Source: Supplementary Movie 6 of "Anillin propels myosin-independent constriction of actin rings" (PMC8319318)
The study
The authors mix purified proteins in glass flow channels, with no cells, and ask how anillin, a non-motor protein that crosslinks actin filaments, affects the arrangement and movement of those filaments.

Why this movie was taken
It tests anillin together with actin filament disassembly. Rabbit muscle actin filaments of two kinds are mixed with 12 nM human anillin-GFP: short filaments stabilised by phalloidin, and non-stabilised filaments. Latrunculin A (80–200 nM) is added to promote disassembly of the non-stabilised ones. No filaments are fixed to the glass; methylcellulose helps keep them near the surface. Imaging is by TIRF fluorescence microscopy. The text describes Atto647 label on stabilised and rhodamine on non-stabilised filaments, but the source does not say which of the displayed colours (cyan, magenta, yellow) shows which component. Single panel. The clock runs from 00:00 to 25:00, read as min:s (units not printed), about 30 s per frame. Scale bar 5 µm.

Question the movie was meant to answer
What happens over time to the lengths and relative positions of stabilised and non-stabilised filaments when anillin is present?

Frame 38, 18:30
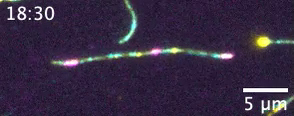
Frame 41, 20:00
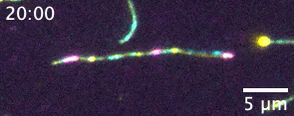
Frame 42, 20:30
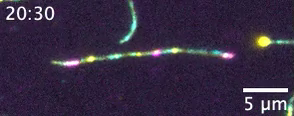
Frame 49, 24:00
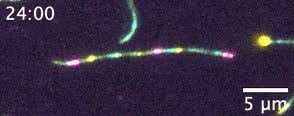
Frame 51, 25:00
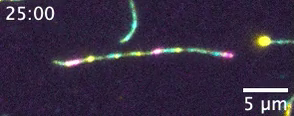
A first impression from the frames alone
Late change within the tip overlap: the outer half keeps the stabilised-filament label but loses co-signal. Frames: at 18:30-19:00 the three labels merge evenly along the whole tip segment. From about 20:00-20:30 to the end it becomes two-part: an inner spot stays bright in the combined labels, while the outer half is dominated by the stabilised-filament label, although the segment itself hardly moves. The notes call this end simply stalled. Inference: the long filament or the anillin may still be withdrawing underneath, so the overlap shrinks and coupling begins to fail, leaving the stabilised filament protruding. Alternatives are bleaching, partial anillin loss, or the outer part lifting slightly, since a longer-wavelength label would fade less with height in TIRF. If real, transport may have a force or crosslinker limit beyond which the tip outruns its cargo.

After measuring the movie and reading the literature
Long filament's label fades under its stabilised cap
In one movie, at one filament tip, the label of a dissolving long actin filament fades beneath the outer part of the short stabilised filament that sits on it, perhaps because the long filament's end withdrew by about half a micrometre without its partner following, although loss of dye is not excluded.

Short stabilised actin filaments sit at the ends of a long, dissolving filament, linked to it by anillin. The authors report that each stabilised filament follows the retreating end, keeping full overlap. The first reader saw the right-hand overlap become two-toned late in the movie. This is one tip in one movie. The test that would settle the cause, raw unclipped channels with speckle tracking, cannot be run on this file.

The change is there. With the colours fixed by Fig. 3, unmixed cyan, the long filament, falls within the tip segment from 474 at 20:00 to 165 at 22:30 and stays low. Its threshold edge moves inward by about 0.55 µm while the stabilised filament hardly moves. The tip is clipped, but unclipped pixels beside it show the same loss: the cyan fraction goes from 0.20 to 0.09-0.10. Anillin falls too, by roughly a third relative to magenta at the gap and less at the extreme end. The end keeps a dim spot, so the pattern is spot, gap, spot.

The likeliest reading, at about 48%, is that the long filament's end withdrew under a stalled partner. The implied 1.4 subunits per second fits the paper's 1.2 ± 1.1, the loss runs from outside in, and a partial anillin drop is expected when two filaments become one.

Several measurements speak against it. Interior places with no free end lose similar amounts of cyan: 1 of 44 windows has a larger step than the tip, though under a bright new anillin spot, and another is close. The label is speckled, so loss of a few dyes could mimic a retreat. The outer edge of the combined green signal does not move. Anillin also declines further in, at x=216-222.

Repetition is weak. In 1 of 2 other movies, Movie 5, cyan falls at the magenta peak, and the Fig. S3 kymograph shows a magenta fringe, but a second measure recovers after a brief dip. Movie 7 shows no late one-way loss.

The idea that coupling is failing, or meets a force or crosslinker limit, is untested. The inner overlap persists and nothing detaches by 25:00. The paper already assumes transient shortening and names friction as a cause of stalling, while Fig. 3a stops at 12.5 min. What may be new is only that shortening can last for minutes at one tip.

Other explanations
1) Bleaching or loss of dye from a speckle, with no movement of the end: about 33%. For: speckled label in Fig. 3a; interior losses of 217 (x=132) and 249 (x=90) against 276 at the tip. Against: tip loss is larger in proportion (59% against 36-37%), gradual and outside-in; anillin also falls there. The deciding test, raw unclipped channels with speckle tracking, cannot be run on this file.
2) Internal gap or severing near x=228 with a short cyan fragment left at the tip: about 9%. For: terminal green spot at x=231. Against: anillin can account for it, and red clipping inflates the cyan estimate. Not excluded.
3) Clipping, colour compression or unmixing error: about 5%. Against: the loss persists in unclipped flanks.
4) Tip lifting in the evanescent field: about 3%. Against: anillin-GFP, at the shorter excitation wavelength, falls less than cyan, and the gap falls more than the extreme end.
5) Anillin loss as the primary event: about 2%. It occurs in part, but is smaller than the cyan loss.

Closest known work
PMC8319318 (source, opened) is nearest: same system, tip-following with full overlap said to be maintained, transient shortening as the assumed drive. Left as new: a possible shortening lasting about 2.5-5 min to the end of the movie, without restoration, at one tip. PMC12402178 (opened, passages only): anillin slides partially overlapping actin along microtubules until overlap is maximal; no disassembling actin filament or lasting overhang in those passages. PMC12407084 and PMC5992172 (search openings only): Ndc80 and kinesin-14 couplers; loose analogies.

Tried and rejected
Red-minus-green outer edge stays at 1.4-1.6 px for most frames. This speaks against the outer end of the combined long-filament-plus-anillin signal moving; it does not isolate the long filament because green contains anillin. Aligned profiles failed in a check and were redone in a check. My first reading that anillin is fully retained was dropped after comparing yellow with magenta. The last-frame collapse of magenta in Movie 5 (708 to 290) could be detachment or focus and was not used. The call budget is spent, so no further test could be run.

